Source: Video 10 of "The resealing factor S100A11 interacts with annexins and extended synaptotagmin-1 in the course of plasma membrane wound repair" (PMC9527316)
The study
The authors use a laser to make small plasma membrane wounds in single cultured human endothelial cells, film the response, and test what calcium-binding and membrane-associated proteins do in repair.

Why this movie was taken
It follows E-Syt1, a calcium-sensing protein anchored in the endoplasmic reticulum (ER) that can tether the ER to the plasma membrane, in a wounded cell. The cell is a HUVEC (primary human umbilical vein endothelial cell) transfected with EGFP-E-Syt1, in buffer with extracellular calcium. Left: EGFP-E-Syt1 (green). Right: the same field showing FM4-64 (fire colours, brighter is more signal), a dye that does not cross intact membranes and fluoresces in lipid-rich membranes; it can enter through a wound. The white triangle marks the wound site at the cell edge. Confocal imaging, 1.56 s per frame; the clock (min:s) runs from -00:02 to 03:04, with wounding at 0, after the second frame. Scale bar 10 µm (from the matching figure legend).

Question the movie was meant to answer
Does the distribution of E-Syt1 change after a membrane wound, and if so when and where, and what does FM4-64 do over the same time?

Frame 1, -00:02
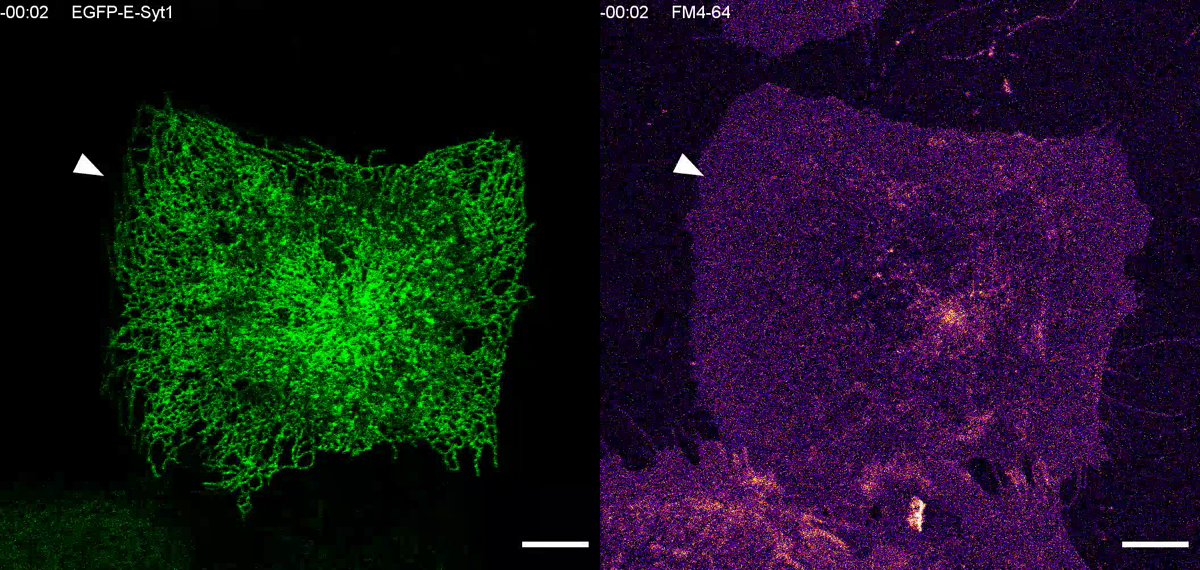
This endothelial cell is intact and at rest, its plasma membrane separating millimolar calcium outside from a cytosol normally held near 100 nM. E-Syt1 is anchored in the ER membrane by a hairpin and carries a lipid-transfer SMP domain and several C2 domains. In other cells, micromolar calcium releases its autoinhibition and lets its C-terminal C2 domain bind PI(4,5)P2 in the plasma membrane, drawing ER and plasma membrane together. A laser wound should let calcium rush in, so the experiment asks whether this tether redistributes, and whether it does so only near the wound or across the cell.

For now EGFP-E-Syt1 traces a continuous ER, with dense membrane in the cell centre opening into a polygonal tubule network that reaches the periphery. It shows no patch at the marked edge, as expected if most of it is not engaged with the plasma membrane. FM4-64 labels the cell surface weakly and fairly evenly, with no hot spot at the future wound, consistent with a sealed membrane. The brighter cluster near the cell centre and scattered puncta are probably dye-bearing membrane already taken up by endocytosis, so they provide the baseline against which dye entry must be judged.

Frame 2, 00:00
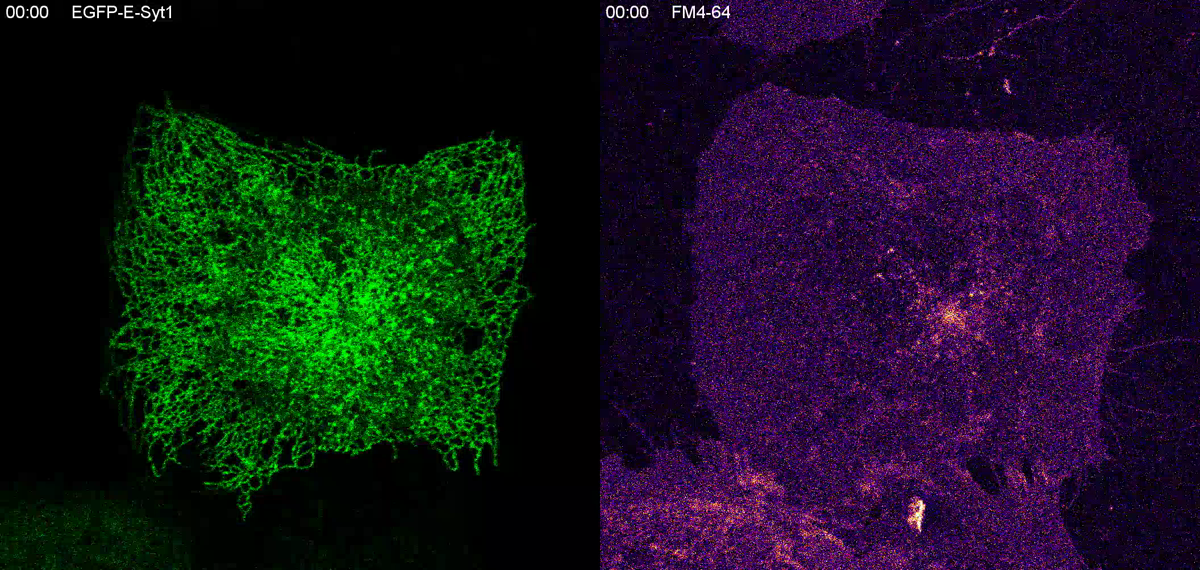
The cell has not yet responded, because the laser fires only after this frame; 00:00 is therefore a second resting time point. The E-Syt1-bearing ER keeps its dense centre and polygonal periphery, and no E-Syt1 gathers at the edge that will be wounded. Individual meshes differ slightly in shape over 1.56 s, consistent with the constant sliding and reshaping of ER tubules known from other living cells, although a small focus shift could contribute.

FM4-64 shows no entry point at that edge, so the plasma membrane still looks sealed. Its central cluster and puncta look slightly different, probably through movement of endocytic membrane or a small change in focus, in a noisy signal. This sets the level of resting fluctuation: a real wound response should exceed these small shifts, persist over successive frames and have a clear spatial relation to the injury.

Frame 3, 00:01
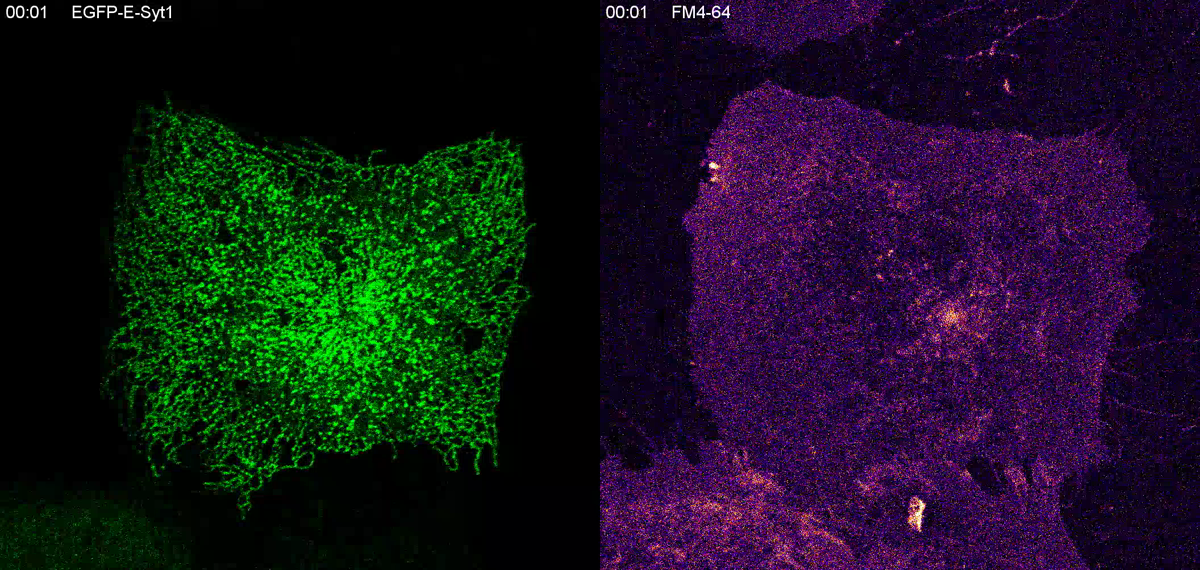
The plasma membrane is now breached, and E-Syt1 has responded across almost the whole cell within about 1.5 s. FM4-64 flares in two compact foci beside a small notch at the marked edge, where dye is probably reaching exposed internal membrane and damaged or folded plasma membrane. A weaker dye haze already extends inward and fades out by about 20 µm, so dye, or dye-accessible membrane, is spreading through the wounded side.

EGFP-E-Syt1 breaks from continuous tubules into dense puncta, far beyond the haze as well as near the injury. It does not gather at the wound; instead its signal within about 10 µm falls by roughly a quarter, while more distant regions lose about a tenth or less. ER may be pulling back or leaving the focal plane there, or the laser may have bleached some EGFP. Tubules persist best at the far and lower margins.

Incoming calcium probably spreads through the cytosol, perhaps amplified by ER calcium release, and drives E-Syt1's C2 domains to cluster at ER–plasma membrane contacts. This movie measures neither calcium nor contact. The ER itself could also be fragmenting: in neurons, NMDA receptor stimulation splits the ER into vesicles reversibly (PMC2668765). An ER luminal marker would help separate them.

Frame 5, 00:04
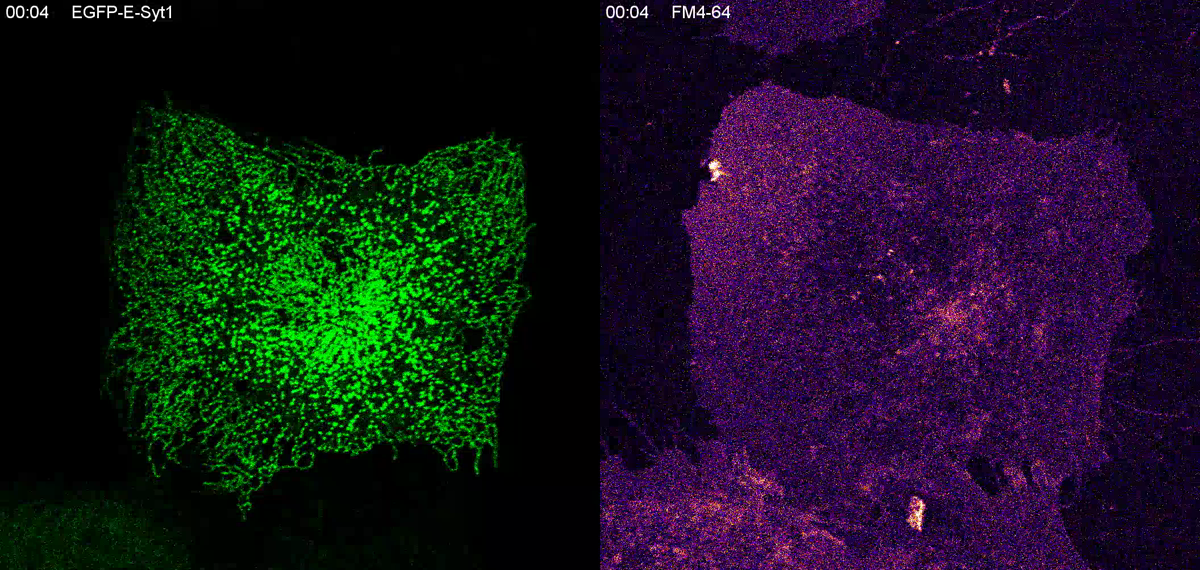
The E-Syt1 response is deepening across the cell. Around the centre and on the far side, the puncta have become larger, brighter and better separated, with fewer links between them and darker gaps. Only the outermost far and lower margins keep many tubules. On the wounded side E-Syt1 stays in finer puncta, still about a quarter dimmer than before injury and without a patch at the wound. The coarsening probably reflects sustained high calcium acting on the denser ER, either by gathering E-Syt1 into larger contact-site clusters or by swelling and fragmenting ER tubules; ER calcium release could contribute.

FM4-64 follows a different pattern. The wound foci enlarge and merge into one compact body, and the haze behind them brightens but still fades out by about 20 µm. Dye is probably entering and partitioning into nearby internal membranes, so sealing is not yet evident. E-Syt1 therefore reorganises well ahead of the dye, as expected if a faster-spreading signal such as calcium drives it.

The dye-bearing cluster near the cell centre begins to dim. Its endosomes may be dispersing, or the cell's height may be changing slightly.

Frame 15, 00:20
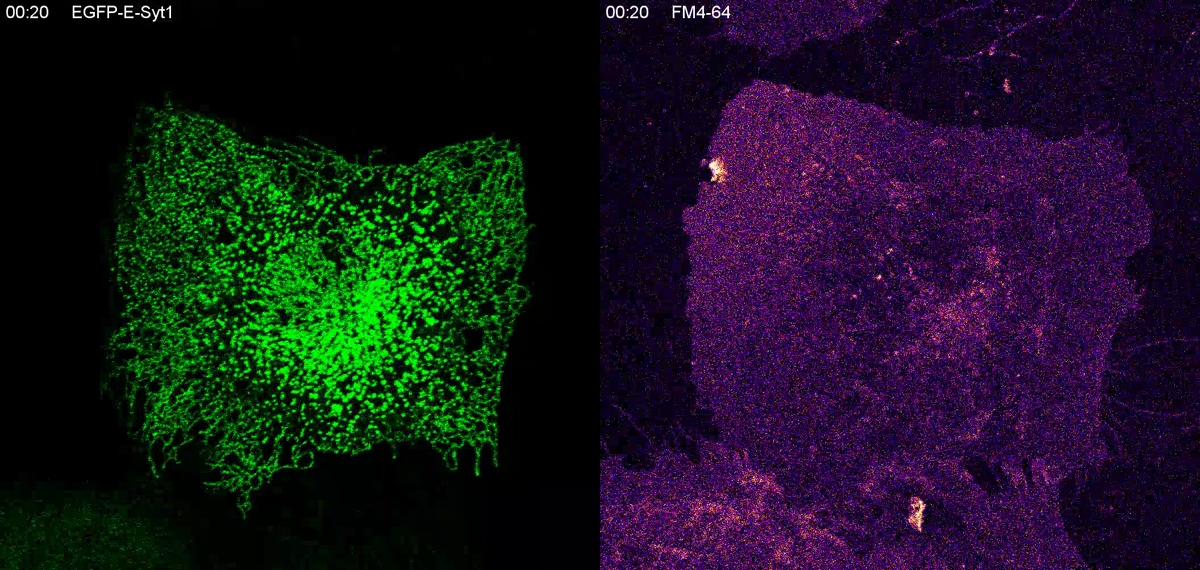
The wounded cell passes the peak of its E-Syt1 response, reached at about 00:10 to 00:15, and recovery is just beginning. Around the centre, the puncta stay large and the densest region has brightened, but the dark gaps have started to refill. At the far and lower margins, E-Syt1 traces clearer loops and open polygons, suggesting that ER tubules there are reconnecting or were never fully broken. On the wounded side it remains in small puncta, though it regains much of the brightness lost at wounding; there is still no patch at the injury.

One guess is that calcium is falling first in the thin margins, where pumps in the nearby plasma membrane can clear it, while the thicker centre recovers later. Greater loss of tubules from the centre, or a small focus change, could also contribute.

The FM4-64 wound focus holds about the same size. Close to it, the haze peaked at about 00:06 and is already falling, while it creeps weakly to 20–30 µm. Dye entry has probably slowed or stopped, with earlier dye spreading inward. The dye-bearing cluster near the centre has dimmed by roughly a third in display brightness since before wounding, through endosome dispersal or a change in cell height or focus. A separate faint cluster begins to appear beside the probable nucleus.

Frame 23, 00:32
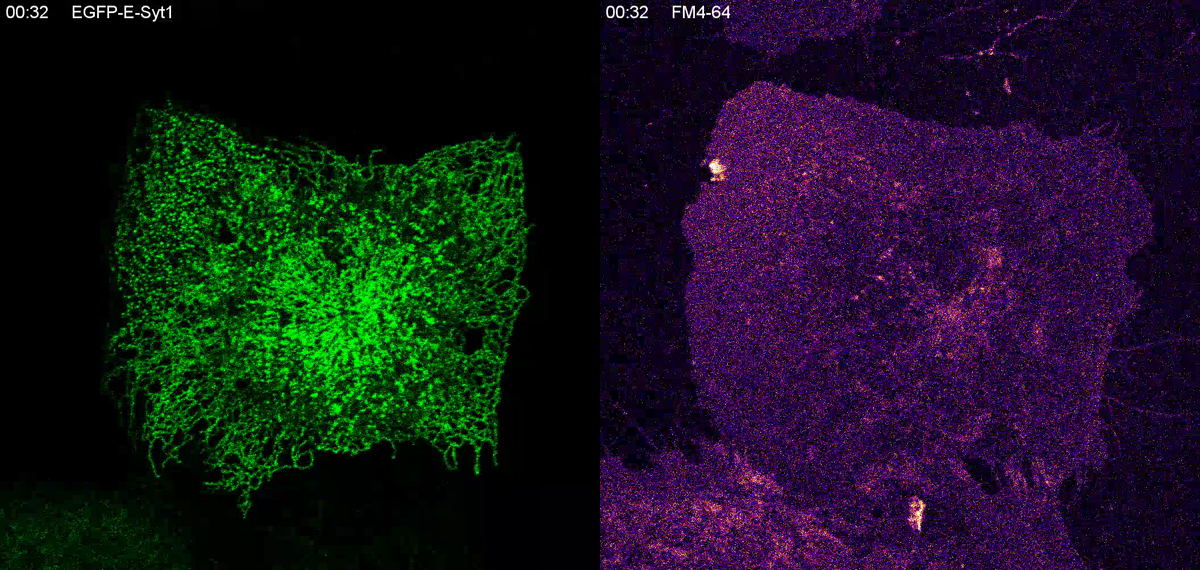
The cell is now reversing much of its E-Syt1 response. Since about 00:20, the large puncta around the centre have shrunk, elongated and linked up, and a faint mesh fills the dark gaps between them, with recovery about half complete by 00:26. The far margin recovers first; the core still holds dense beads and short radial strands. The speed suggests that cytosolic calcium is falling, so E-Syt1 leaves its clusters and spreads back through the ER while any broken tubules fuse again. It also makes lasting ER loss from the centre unlikely.

Recovery is not uniform. The corner beside the wound keeps discrete puncta, which now stand out more sharply, while the far margin carries open polygons. Calcium may be clearing last near the injury, or that ER may be more damaged.

The FM4-64 focus has stopped growing and shrinks slightly, and the haze near it continues to fall. Together with E-Syt1 recovery, this strengthens the case for sealing, which in laser-wounded HUVEC typically takes about 30 s (PMC11672324). Beside the probable nucleus, the new dye-bearing cluster steadily brightens, with no dye front joining it to the wound.

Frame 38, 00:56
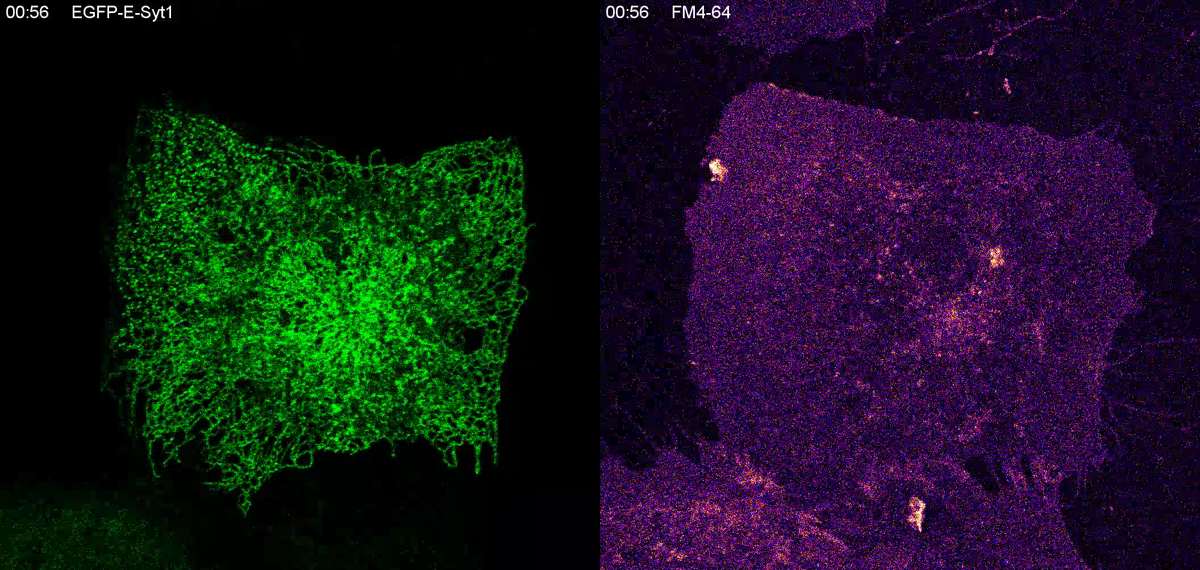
The cell continues to restore its E-Syt1 network, though more slowly than before 00:32. Around the centre, the remaining beads shrink and join into a finer, more continuous mesh, close to its pre-wound texture. The wound-side corner lags: its puncta remain almost as discrete as at 00:32, and open polygons have not returned. The contrast with the recovered far margin points to something local, either slower calcium clearance or damage to that ER. E-Syt1 still forms no patch at the wound.

The FM4-64 wound focus stays compact and the haze behind it keeps fading, so sealing remains the likelier reading. The new dye-bearing cluster beside the probable nucleus, absent before wounding, brightens steadily and becomes more compact. With no dye front linking it to the wound, it is probably endocytic membrane gathering there or receiving dye from internalised plasma membrane. Dye redistributing through the cytoplasm, or an organelle drifting into focus, could also contribute. The older central cluster, which dimmed after wounding, is only slowly regaining brightness.

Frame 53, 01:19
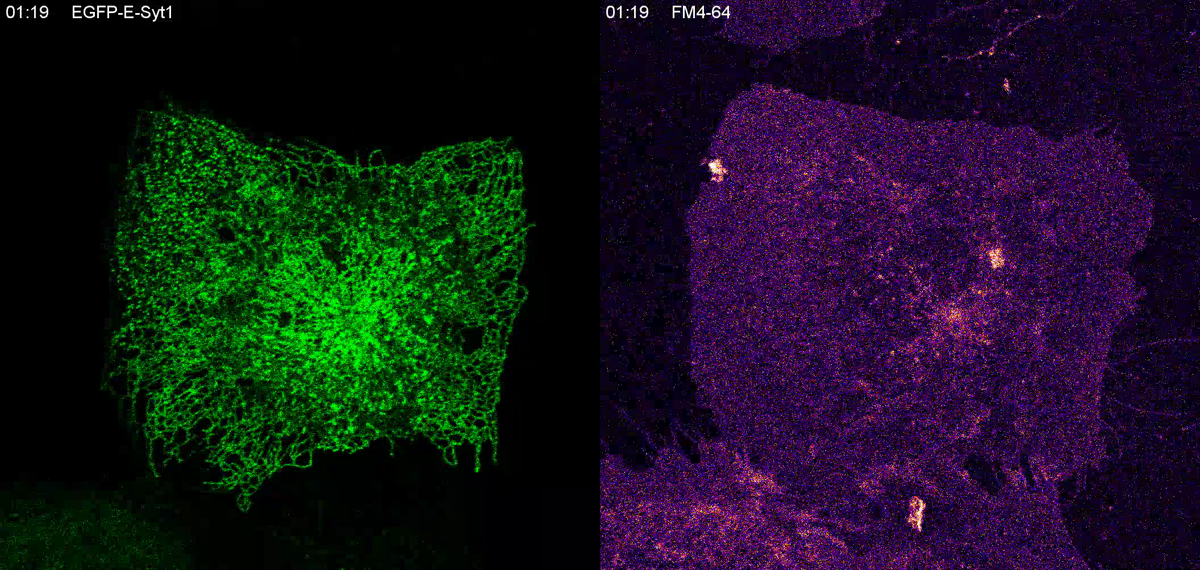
The cell's E-Syt1 recovery has slowed to a near plateau. The far and lower margins keep their open polygons, but the wound-side corner still holds discrete puncta, only slightly softer in contrast than at 00:56. Calcium may stay higher there, or that ER may need longer to reconnect. E-Syt1 still forms no patch at the wound.

In the centre, E-Syt1-bearing ER keeps a radial arrangement, and dye-bearing membranes around the same point brighten gradually back toward the star-like cluster seen before wounding. Both probably follow microtubules converging near the centrosome, with the dye marking endosomes or other internal membranes that dispersed and are gathering again. A change in cell height or focus could also explain dimming and return. The newer compact cluster beside the probable nucleus has brightened further and is levelling off.

The FM4-64 wound focus stays compact, and the haze behind it continues to fade, which favours a sealed membrane. The neighbouring cell's surface label does not fade, so general bleaching is not the cause, although dye trapped inside, unlike surface dye, cannot be replaced from the buffer and could still bleach.

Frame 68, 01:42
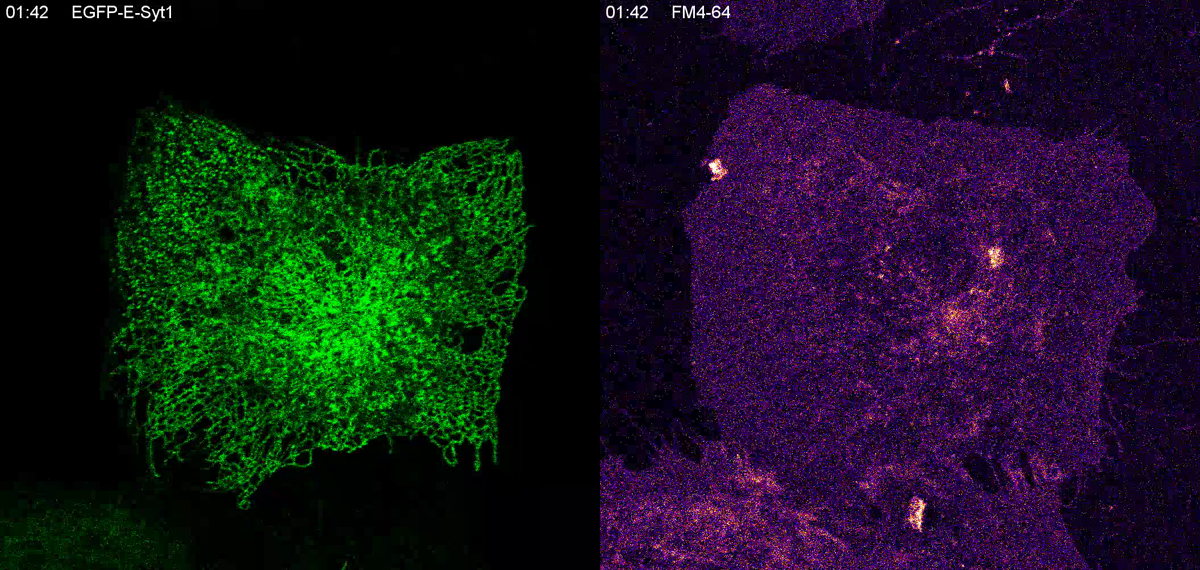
The cell is now in slow, late recovery. Near the wound, E-Syt1 remains in discrete puncta, while faint signal rises slightly in the gaps between them and some lie in short chains, though without the open polygons of the far margin. So slight a gain is compatible with delayed recovery, as the last of the local calcium is cleared or broken tubules fuse again, but does not rule out lasting local ER damage. E-Syt1 still forms no patch at the injury, and the far margin's polygons only shift slightly, as ER tubules do at rest.

The FM4-64 wound focus neither grows nor sends dye inward, and the haze behind it keeps fading toward its pre-wound level, so a sealed membrane remains the best reading. Labelled membrane persists at the wound.

The star of dye-bearing membranes near the centre stays in place, flickering in clarity from frame to frame, and remains dimmer than before wounding. The compact cluster beside the probable nucleus also persists and brightens slightly.

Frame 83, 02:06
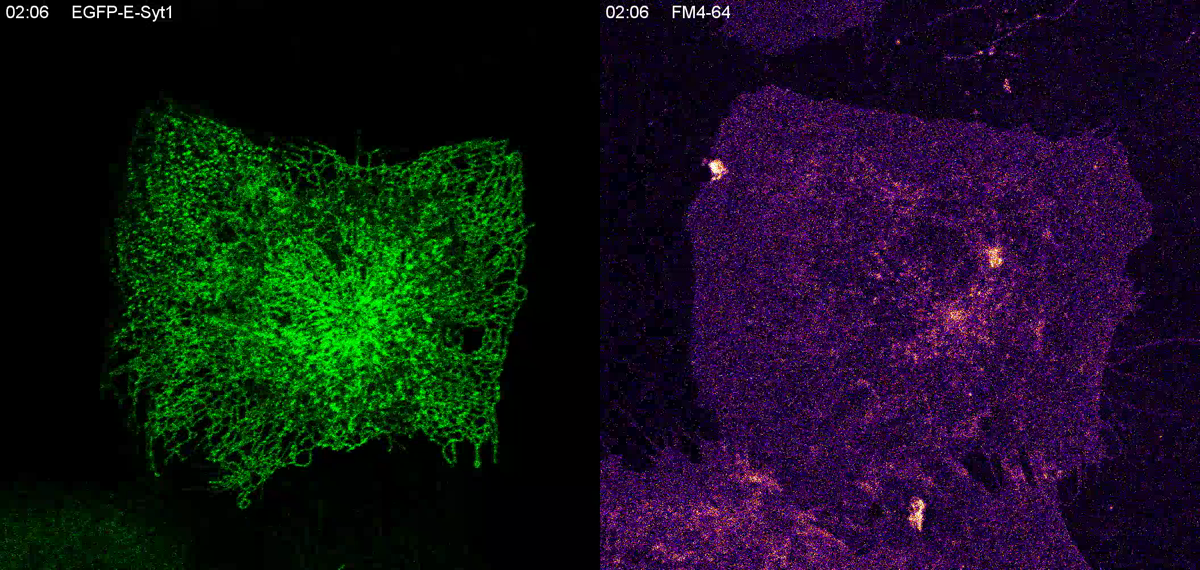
The cell has almost settled, and what remains of its E-Syt1 recovery is slow and mostly on the wounded side. There the puncta stand out slightly less, with more of a faint mesh between them. Open polygons like those of the far margin are still missing, so recovery near the injury is still incomplete about two minutes after wounding. E-Syt1 still forms no patch at the wound.

The FM4-64 focus stays compact and bright, with no new dye spreading inward, and the haze near it has returned to about its pre-wound level. This fits a sealed membrane with labelled membrane, probably damaged or folded, left at the repair site. Haze lost from this side is not matched by a comparable rise elsewhere in the cell, so dye has probably left, bleached or moved into compact organelles.

Around the cell centre, E-Syt1-bearing ER looks more radial, and the dye-bearing membranes keep their star shape. Their shared centre suggests a standing arrangement, probably along microtubules near the centrosome, although small focus shifts may explain part of its changing clarity.

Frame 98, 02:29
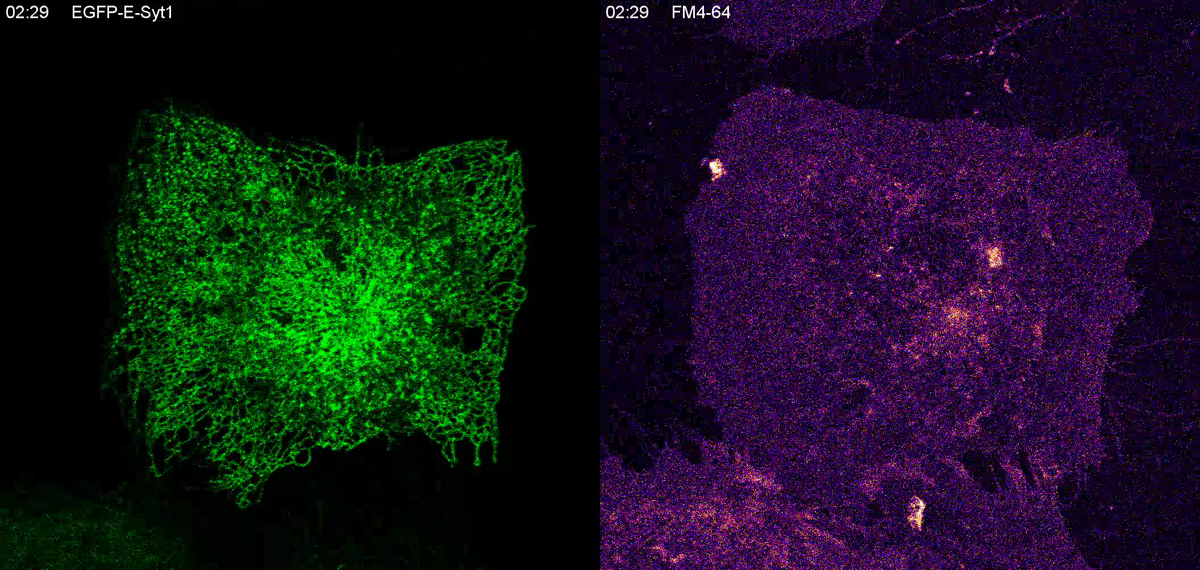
The cell has reached a near steady state, with its E-Syt1 network largely restored but not uniform. Differences in the dense central ER are no larger than the flicker between neighbouring moments, and the far-margin polygons only shift slightly. The wound-side corner still holds many small puncta with little new mesh between them, so the recovery I described there at 02:06 has made no clear further progress.

That persistence makes lingering calcium a weaker explanation. In a sealed cell, free calcium should even out and be pumped away well within two minutes, so a slow leak would be needed to keep it high near the injury. Slow re-fusion of damaged ER tubules, or E-Syt1 remaining clustered there, now seems more likely, though neither is measured.

The FM4-64 focus stays compact and bright, with no renewed inward spread, which argues against a large leak. E-Syt1 still forms no patch at the wound.

